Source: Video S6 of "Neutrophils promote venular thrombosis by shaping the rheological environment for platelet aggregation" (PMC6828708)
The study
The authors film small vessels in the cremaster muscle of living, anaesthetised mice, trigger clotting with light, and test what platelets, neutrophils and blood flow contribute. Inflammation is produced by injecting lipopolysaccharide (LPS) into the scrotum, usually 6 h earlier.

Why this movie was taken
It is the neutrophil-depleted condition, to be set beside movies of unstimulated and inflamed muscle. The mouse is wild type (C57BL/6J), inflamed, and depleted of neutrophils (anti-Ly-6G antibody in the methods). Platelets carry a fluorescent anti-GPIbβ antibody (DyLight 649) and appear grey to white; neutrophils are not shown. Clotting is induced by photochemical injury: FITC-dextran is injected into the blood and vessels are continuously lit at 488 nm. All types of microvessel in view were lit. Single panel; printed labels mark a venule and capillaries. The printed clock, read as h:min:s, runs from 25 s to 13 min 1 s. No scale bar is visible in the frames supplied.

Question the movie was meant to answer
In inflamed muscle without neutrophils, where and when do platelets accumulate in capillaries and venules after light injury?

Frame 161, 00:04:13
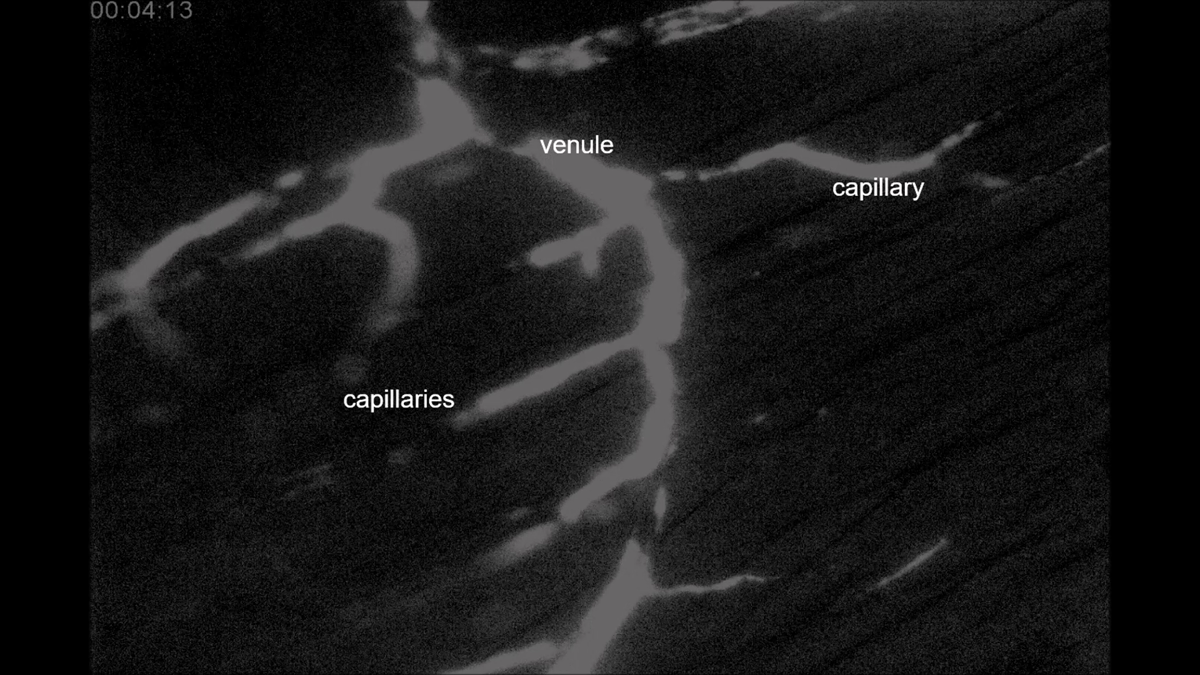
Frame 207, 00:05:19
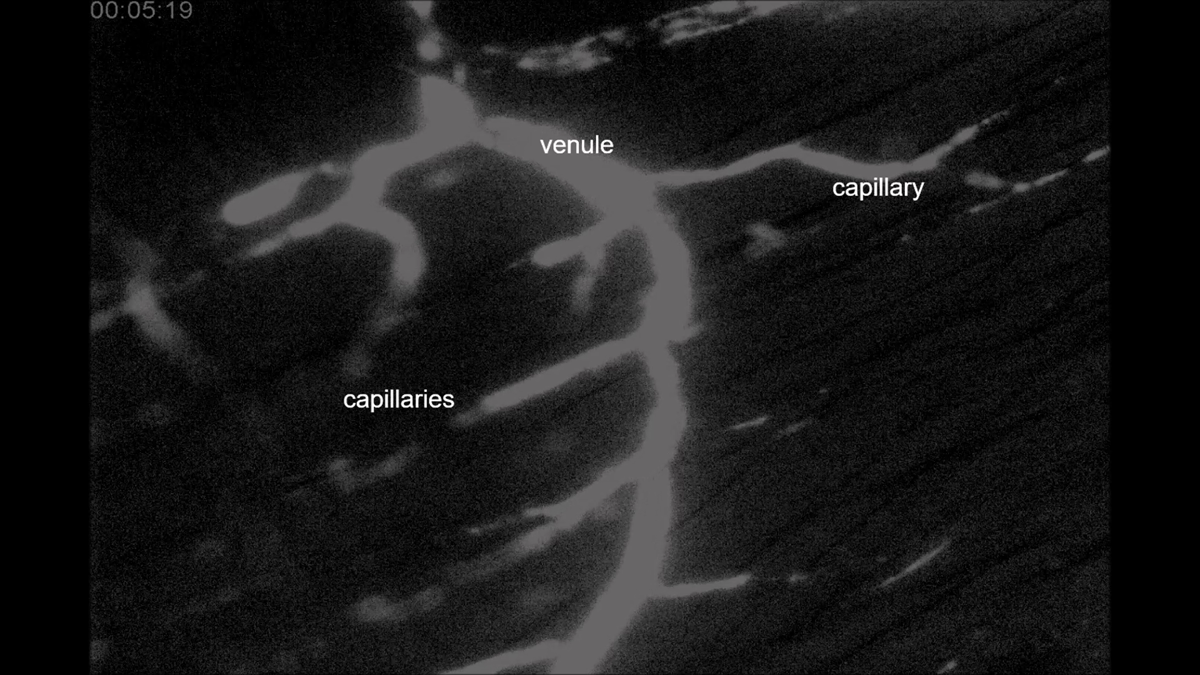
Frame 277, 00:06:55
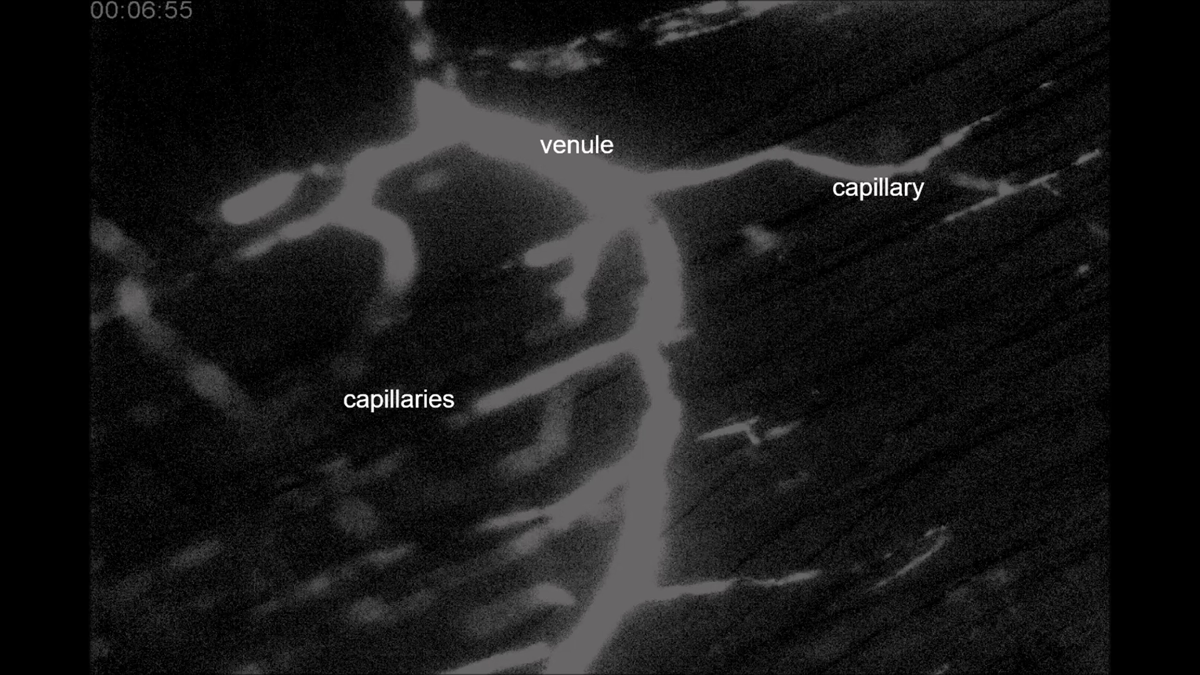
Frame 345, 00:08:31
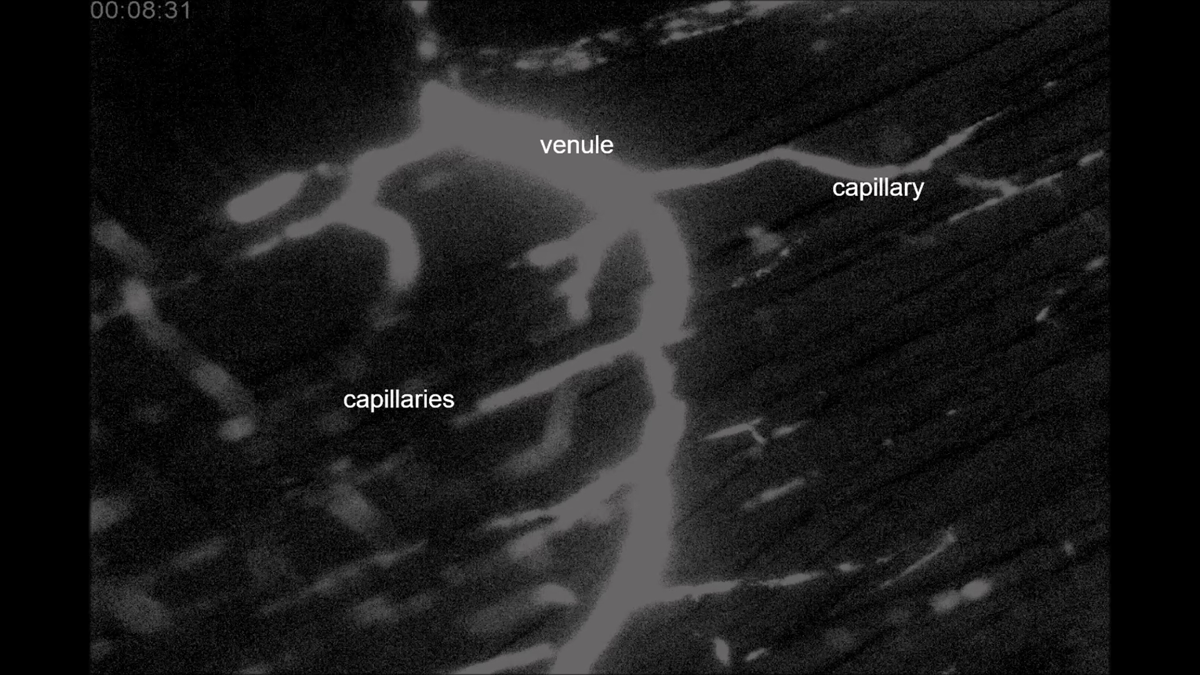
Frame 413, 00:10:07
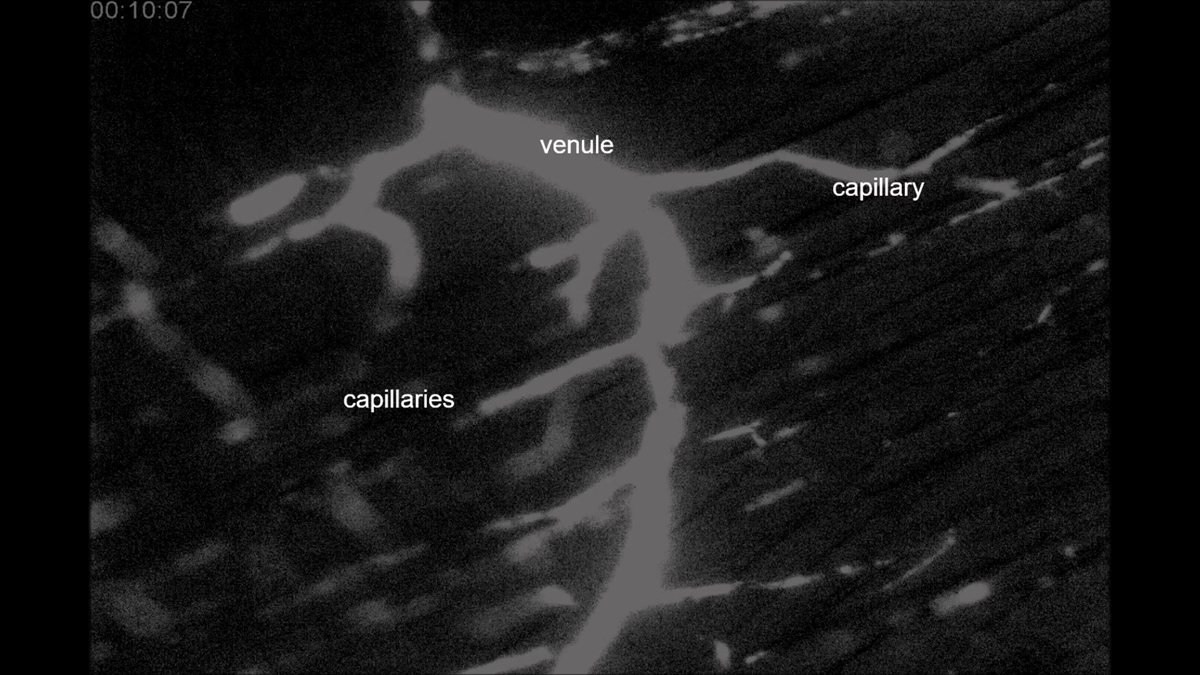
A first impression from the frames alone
The drain sheds a lumen-filling platelet column, leaves little behind and never refills. Frames: the column fills the drain at 3:37 and is gone by 3:43, and loose venule wall strands go in the same step. Only a blunt wedge and a thin beaded string remain. The string keeps its position for about 9 min, and the lumen around it stays dark although the light stays on. Inference: much of the column was probably poorly anchored, stacked or stagnant platelets rather than wall thrombus. The lack of regrowth means either that few platelets reach this segment or that its wall resists adhesion. No departing fragment is seen.

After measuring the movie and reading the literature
A clot breaks away and only partly regrows
In one inflamed mouse muscle without neutrophils, a platelet clot filling the visible part of a collecting venule vanished within six seconds and then regrew only a short stump that stopped lengthening; why it stopped is not shown.

This rests on one event in one vessel, without a flow, fibrin or second platelet label; cause and mechanism are untested.

The labelled venule and a left tributary join a larger vessel leaving the top of the field, here called the drain (direction inferred from layout). Platelets build up in it from the first image, first as bright masses beside an open channel, and fill it by about 2:13. Between 3:37 and 3:43, one imaging step, the visible column goes: bright area falls by 85% and lumen intensity from the display ceiling to near background. Registration shows no shift above 0.1 px. Material also leaves the venule's neck and lower end in that step, which suggests, without proving, a pulse of flow or pressure.

The first reader's 'never refills' needs correcting. A stump grows from 660 to 3222 px, advancing about 43 px in 100 s, then stalls and slowly shrinks. An earlier, smaller loss from the same drain, at 2:31, did refill, which argues against a wall that simply resists adhesion.

Why did regrowth stop? Loss of supply through the tributaries is my leading reading, at about even odds. For it: stump area peaks at 325 s, when the venule neck becomes solidly filled. Against it: 87% of the regrowth was over by 265 s, when the neck was still only partly filled, and the drain had refilled earlier with the neck in a similar state. A changed wall, fast clearing flow or an ordinary end of growth remain possible. The beaded string adjoins the neighbouring arteriole's beaded line and may not be residue.

In unstimulated muscle (S2) one thrombus at a capillary mouth leaves the wall as a body and is seen in transit. That site stayed almost empty for about two minutes although the lumen remained grey, then regrew past its former size. So delayed regrowth alone does not prove lost supply. Detachment was seen in 1 of 5 other movies opened; S3 showed no comparable loss, but with a different threshold, and there is one field per condition. No claim about neutrophils follows.

The source paper measures onset and cessation of flow; embolisation was not found in the text, Figs 1-2 or supplement text examined. The nearest paper opened, PMC6899896, counts emboli after laser injury and treats some shedding as normal. The event is real but of a known kind; what remains is one example in which an emptied venule did not refill. A flow tracer or later second platelet label would decide why.

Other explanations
(1) Upper wall no longer adhesive, or platelets locally inhibited: about 20%. Against: the same segment filled between 25 and 133 s, refilled after a partial loss, and the stump readvanced about 43 px. For: growth stalled before the neck was sealed. (2) Fast flow keeps the emptied segment clear: about 20%. Lumen is slightly above tissue, but stump glow confounds this. (3) Neither: ordinary end of growth or clot retraction, consistent with the slow shrinkage after 325 s: about 10%. For the loss itself: (4) stagnant, unaggregated platelets flushed out, about 25% as a contributor; for: sharp loss, little residue; against: the column grew from bright masses with an open channel beside them (f10-f49, f92). (5) Focus, field shift, splice or display artefact: <3%. (6) The string is a separate small vessel or strand joined to the neighbouring arteriole rather than residue: about 40%.

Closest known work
Nearest: PMC6899896 (opened, passages): laser injury in mice; counts emboli (>25% of maximum thrombus size) and notes 'normal shedding observed in this laser injury model'. Same kind of event; differs in injury, thrombus size and genotype question. PMC3880267 (opened, passages): detachment as flow resuming after occlusion, in vitro, human blood. PMC6191445 (opened, passages): thrombus dissolution promoted by shear-dependent cGMP in cremaster arterioles. PMC3401143 (opened, passages): same light/dye cremaster approach with LPS; flow cessation must last 60 s; emptied segments not followed. PMC4495092 (opened, passages): cremaster, ferric chloride, 'sustained cessation'. Left as new: one description of a whole visible column lost from a collecting venule, with only a stump regrowing.

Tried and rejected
Drift or focus: registration <=0.1 px. Circulating platelets in the emptied lumen: lumen fluctuates more in absolute terms than tissue (2.05 vs 0.81), but its mean is about three times higher, so no conclusion. S3 and S5 search: largest events 504 and 620 px, while the detector found the 2676 px S2 event; thresholds differed between movies (183, 182 and 117), so sizes are not strictly comparable. Neutrophil depletion as cause: not testable, and a second case occurs in non-depleted S2. Tight coupling of stump growth to neck closure: not supported; most growth ended about a minute before the neck sealed.

